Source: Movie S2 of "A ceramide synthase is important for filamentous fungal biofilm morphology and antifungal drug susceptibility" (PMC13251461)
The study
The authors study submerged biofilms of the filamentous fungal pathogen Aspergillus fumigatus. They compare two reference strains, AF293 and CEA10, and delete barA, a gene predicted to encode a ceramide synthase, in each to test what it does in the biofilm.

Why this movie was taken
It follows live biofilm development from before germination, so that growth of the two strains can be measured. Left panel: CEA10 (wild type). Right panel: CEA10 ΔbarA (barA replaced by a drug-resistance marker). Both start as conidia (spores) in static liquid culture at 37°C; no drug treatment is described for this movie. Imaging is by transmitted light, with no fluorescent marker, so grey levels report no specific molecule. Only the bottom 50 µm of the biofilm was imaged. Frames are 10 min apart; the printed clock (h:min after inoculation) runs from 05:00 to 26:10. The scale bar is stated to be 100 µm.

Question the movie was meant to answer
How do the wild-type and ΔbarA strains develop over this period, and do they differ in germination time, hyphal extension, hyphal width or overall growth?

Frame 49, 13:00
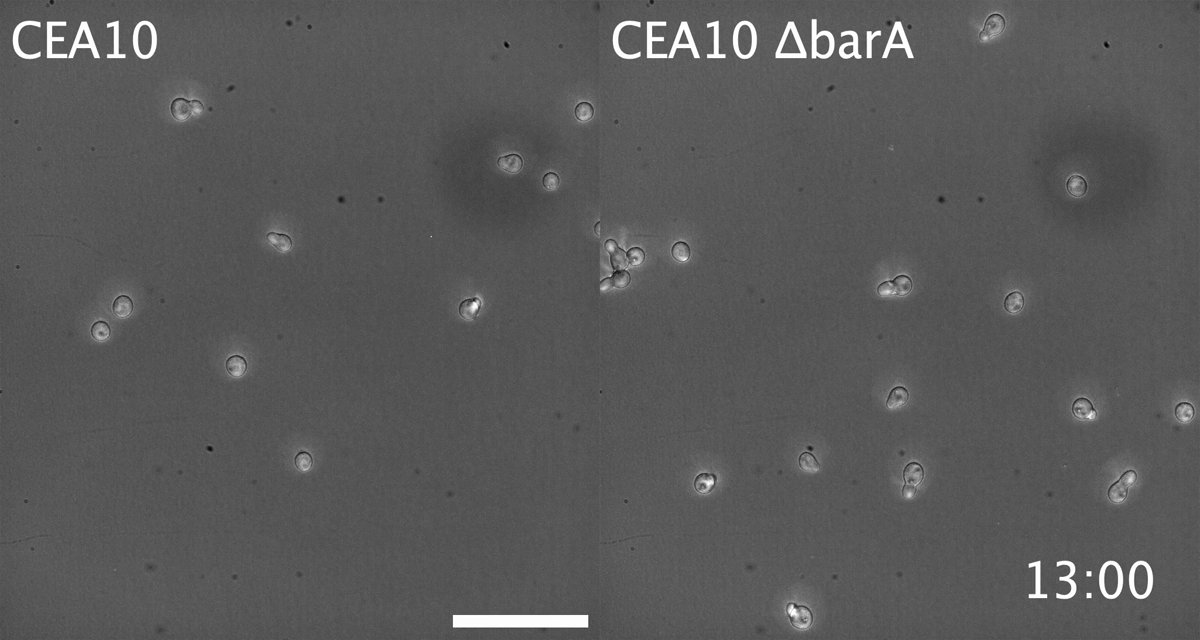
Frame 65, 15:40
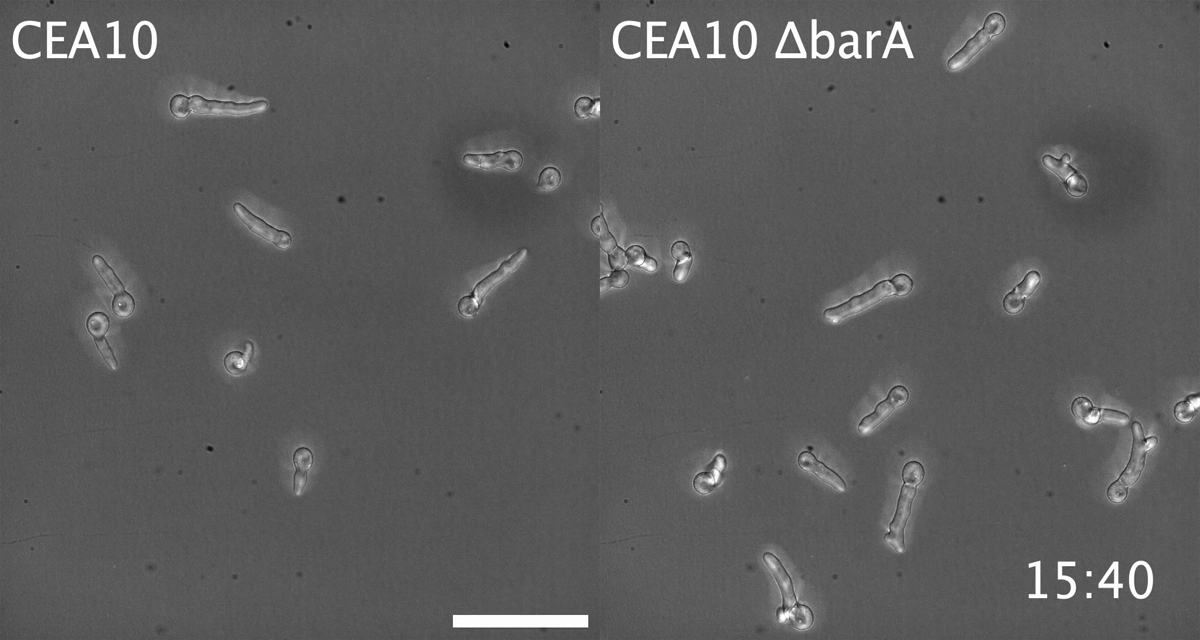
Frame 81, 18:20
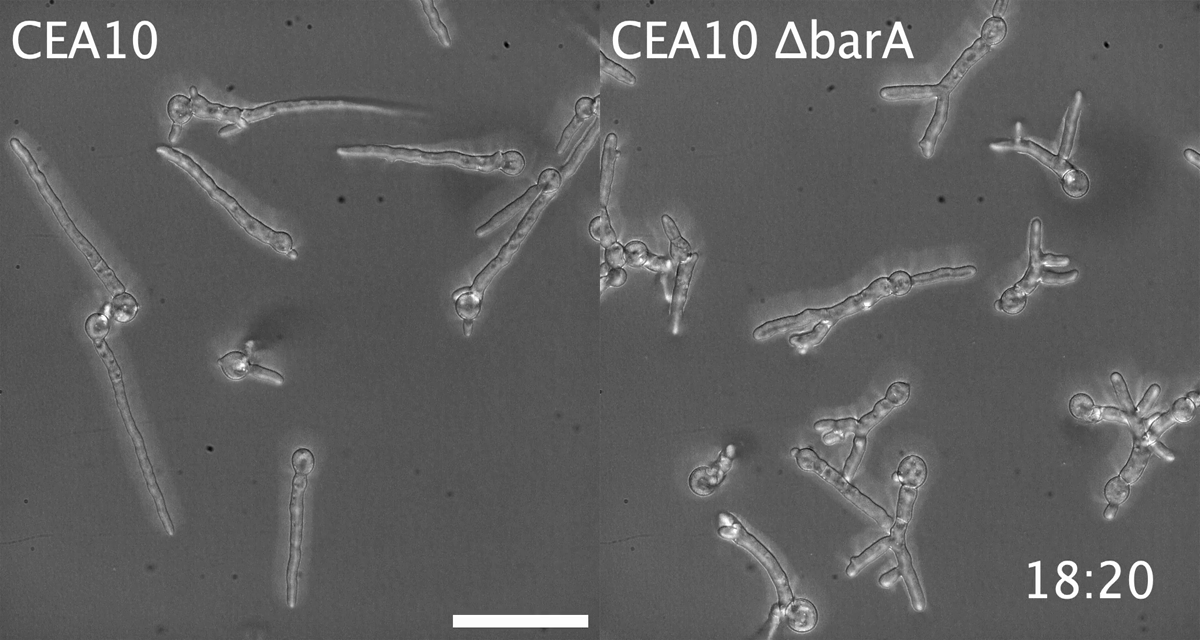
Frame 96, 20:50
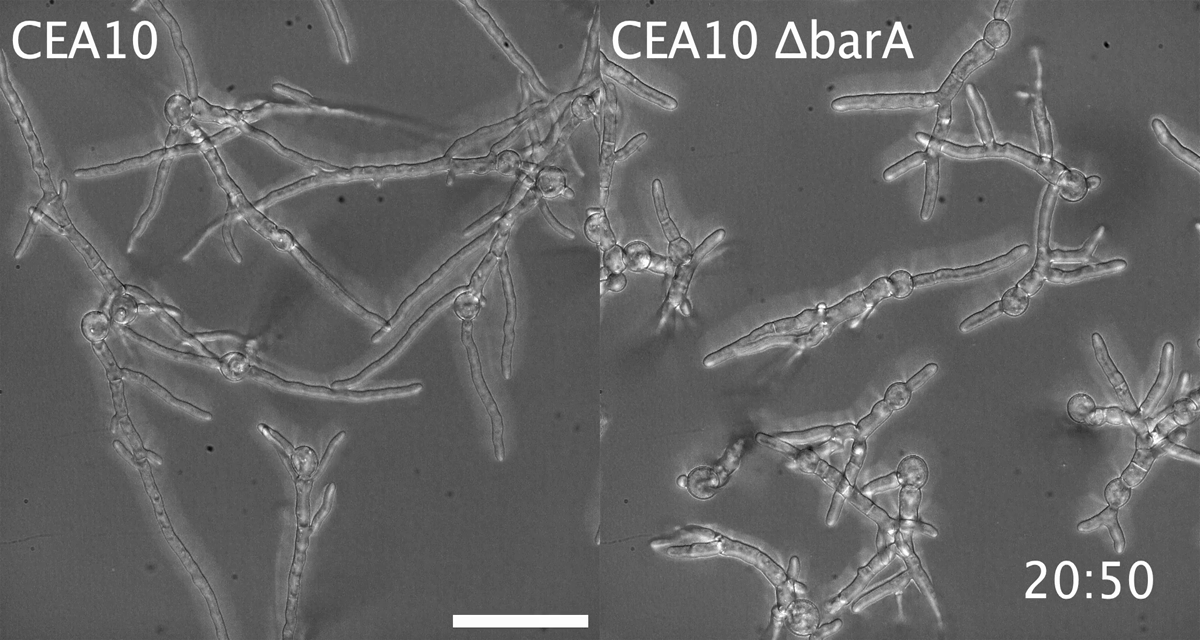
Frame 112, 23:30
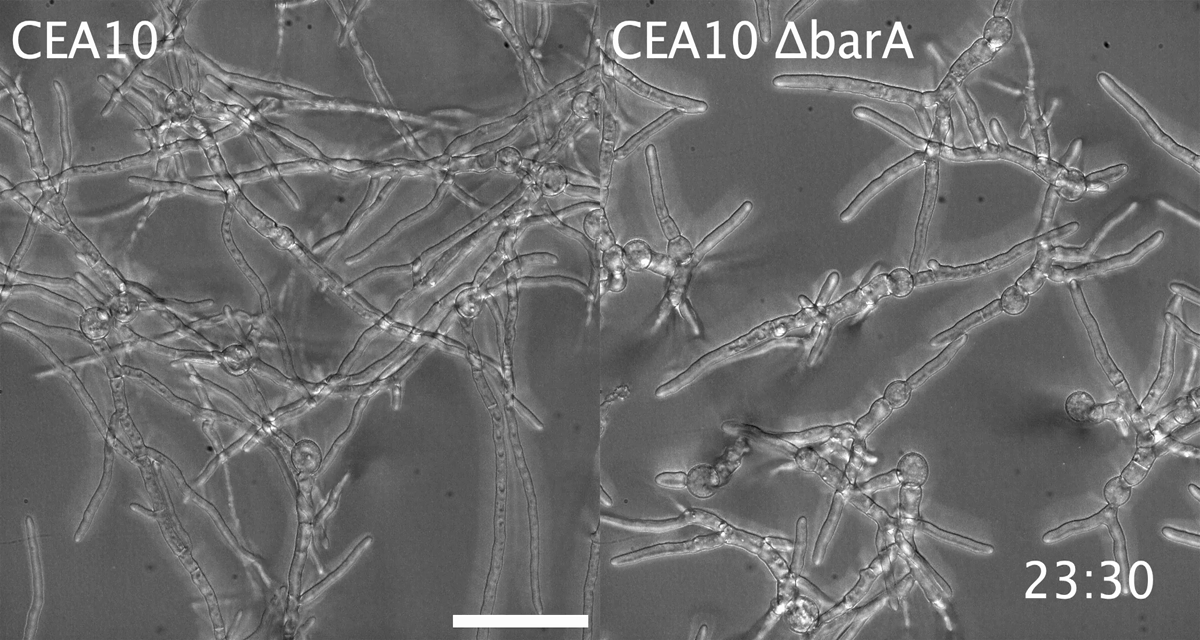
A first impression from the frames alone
One mutant cell carries a split first apex and a stable, narrower second apex at the same time. SEEN: this germling's broad first tube has a lobed or split end by about 15:50-16:20. From 16:20 its conidium sends out a narrower tube the other way, which stays straight and unsplit past 20:50. Two neighbours' second tubes also run unsplit, while one forks at 18:50-19:30 and one remains a stub. INFERENCE: if splitting and stability coexist in one cell, a gradual cell-wide compensation over time (my earlier suggestion) is not enough. Something local, such as tip width, wall inherited from the swollen spore, or a tip-specific lipid domain, may decide whether an apex holds together. Alternatively, compartments separated by septa may differ.

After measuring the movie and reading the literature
One mutant cell: split and unsplit growing tips
In a fungus lacking a ceramide synthase, one cell's first germ tube split at its tip while a second tube from the same spore grew unsplit for ten hours, but the counts from other cells do not show that second tubes are protected.

First, what limits the claim. The test it most needs, comparing tips at equal clock time, came out against a protected second tube (P = 0.25, low power). Markers needed for a cause are absent. All counts are by eye, ±2 frames, in one CEA10 field.

The mutant lacks a ceramide synthase that related fungi need to keep one growth zone at the hyphal tip. The reader's cell is real (1 of 1). Near x 900, y 285, the first tube grows about 72 px, forms a lobe on one flank of its apex at frames 64-66 and has two apices by frame 68. A second tube emerges on the other side at frame 66 and shows no split in the frames viewed to the end, 62 frames and 223 px later; its first side branch arises far behind the tip.

But the main lobe of the split first tube is also stable, to at least frame 98, and extends as fast (4.1 vs 4.0 px/frame), while its side arm splits again at frames 78-82. Apices of this germling therefore differ at one time, which speaks against a strict cell-wide switch in this cell, but the difference does not follow tube order.

In the CEA10 mutant 8 of 9 first tubes, 6 of 10 of their arms and 1 of 7 second tubes split; by tube age first vs second gives P = 0.043. Second tubes are mostly born later. In AF293, of about 6 later outgrowths roughly 3 stay whole, 2 fork and 1 is unclear. A simple decline with colony age is not secure either: no scored CEA10 tip splits after frame 90, yet an unscored arm branches near its tip at frames 88-92 and an AF293 outgrowth forks at frames 100-110.

Width does not rescue the rule: the target's second tube is narrower, but over 26 segments AUC is 0.41, with a poor edge measure. Septa and lipid domains are untested.

The paper plots slower extension and wider hyphae (Fig. S5) and reduced tip filipin (Fig. S8), and attributes increased branching to impaired polarity maintenance. The nearest opened paper already records extensive apical branching in A. nidulans barA mutants. What is left as new is one filmed example of sibling apices with different fates. The best reading is the known polarity defect acting tip by tip (inference, about 65%).

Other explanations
1. Second tubes are intrinsically more stable (about 12%). FOR: 1 of 7 vs 8 of 9 in CEA10; the target's second tube reached about three times the length at which the first split. AGAINST: second tube of the cell near x 1115, y 500 forks within about 8 frames; about 2 of 6 later AF293 outgrowths fork; P = 0.25 at equal clock time.
2. Clock- or colony-age-dependent risk alone (about 10%). FOR: 0 scored CEA10 splits after frame 90. AGAINST: in the target, one apex splits at frames 78-82 while two others do not; late branching near the tip and a late AF293 fork.
3. Width (about 4%). FOR: target's second tube is narrower (12-13 vs about 15 px). AGAINST: AUC 0.41 over 26 segments; a broad arm of the top cell stays whole for at least 34 frames and the forking CEA10 second tube is narrow, 9.2 px. Poor measure, weak negative.
4. Compartments separated by septa (about 5%). FOR: septum-like lines at some tube necks and near the base of the target's second tube by frames 86-90. AGAINST: second tube emerges before a clear septum is seen. Pore state untestable.
5. Subapical branching or focus misread as splitting (about 4%). FOR: asymmetric lobe, oblique contrast. AGAINST: lobe arises at the apex and both tips are followed.

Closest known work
Nearest: PMC5954224 (review, passages opened): A. nidulans barA deletion 'reduces growth and causes extensive apical branching, along with a mislocalization of lipid rafts from the hyphal tips'. Same gene class and tip phenotype. Left as new: one time-lapse example that sibling apices of one germling differ in fate, now in A. fumigatus.
PMC3084840 (Fusarium Bar1, passages opened): tip sterol domain lost, wider germ tubes, Spitzenkörper not consistently displayed. No live comparison of sibling tubes in the passages read.
PMC13251461 (source, passages opened): increased branching and wider hyphae, no tip lineage analysis in what was read.
PMC3722221 (search abstract only): A. niger ΔracA, frequent dichotomous branching; different gene.
The original A. nidulans barA paper was not opened.

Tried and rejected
First/second rule: P = 0.043 by tube age but P = 0.25 at equal clock time; 1 CEA10 second tube and about 2 AF293 later outgrowths fork. Age-only decline: 0 scored CEA10 splits after frame 90, contradicted by a late near-tip branch and a late AF293 fork. Width: AUC 0.41 over 26 segments; several fits unreliable, c4 middle arm wrong. Extension speed: 3.4, 4.0 and 4.1 px/frame from hand-read points, no useful contrast. Focus or drift artefact: two apices separate and are followed. Wrong-cell check: the cell near x 900, y 400 forms its second tube about frame 81, so the target is the cell near x 900, y 285. Not run: repeat scoring by a second observer, coding side buds as splits, formal AF293 count; no calls remained.

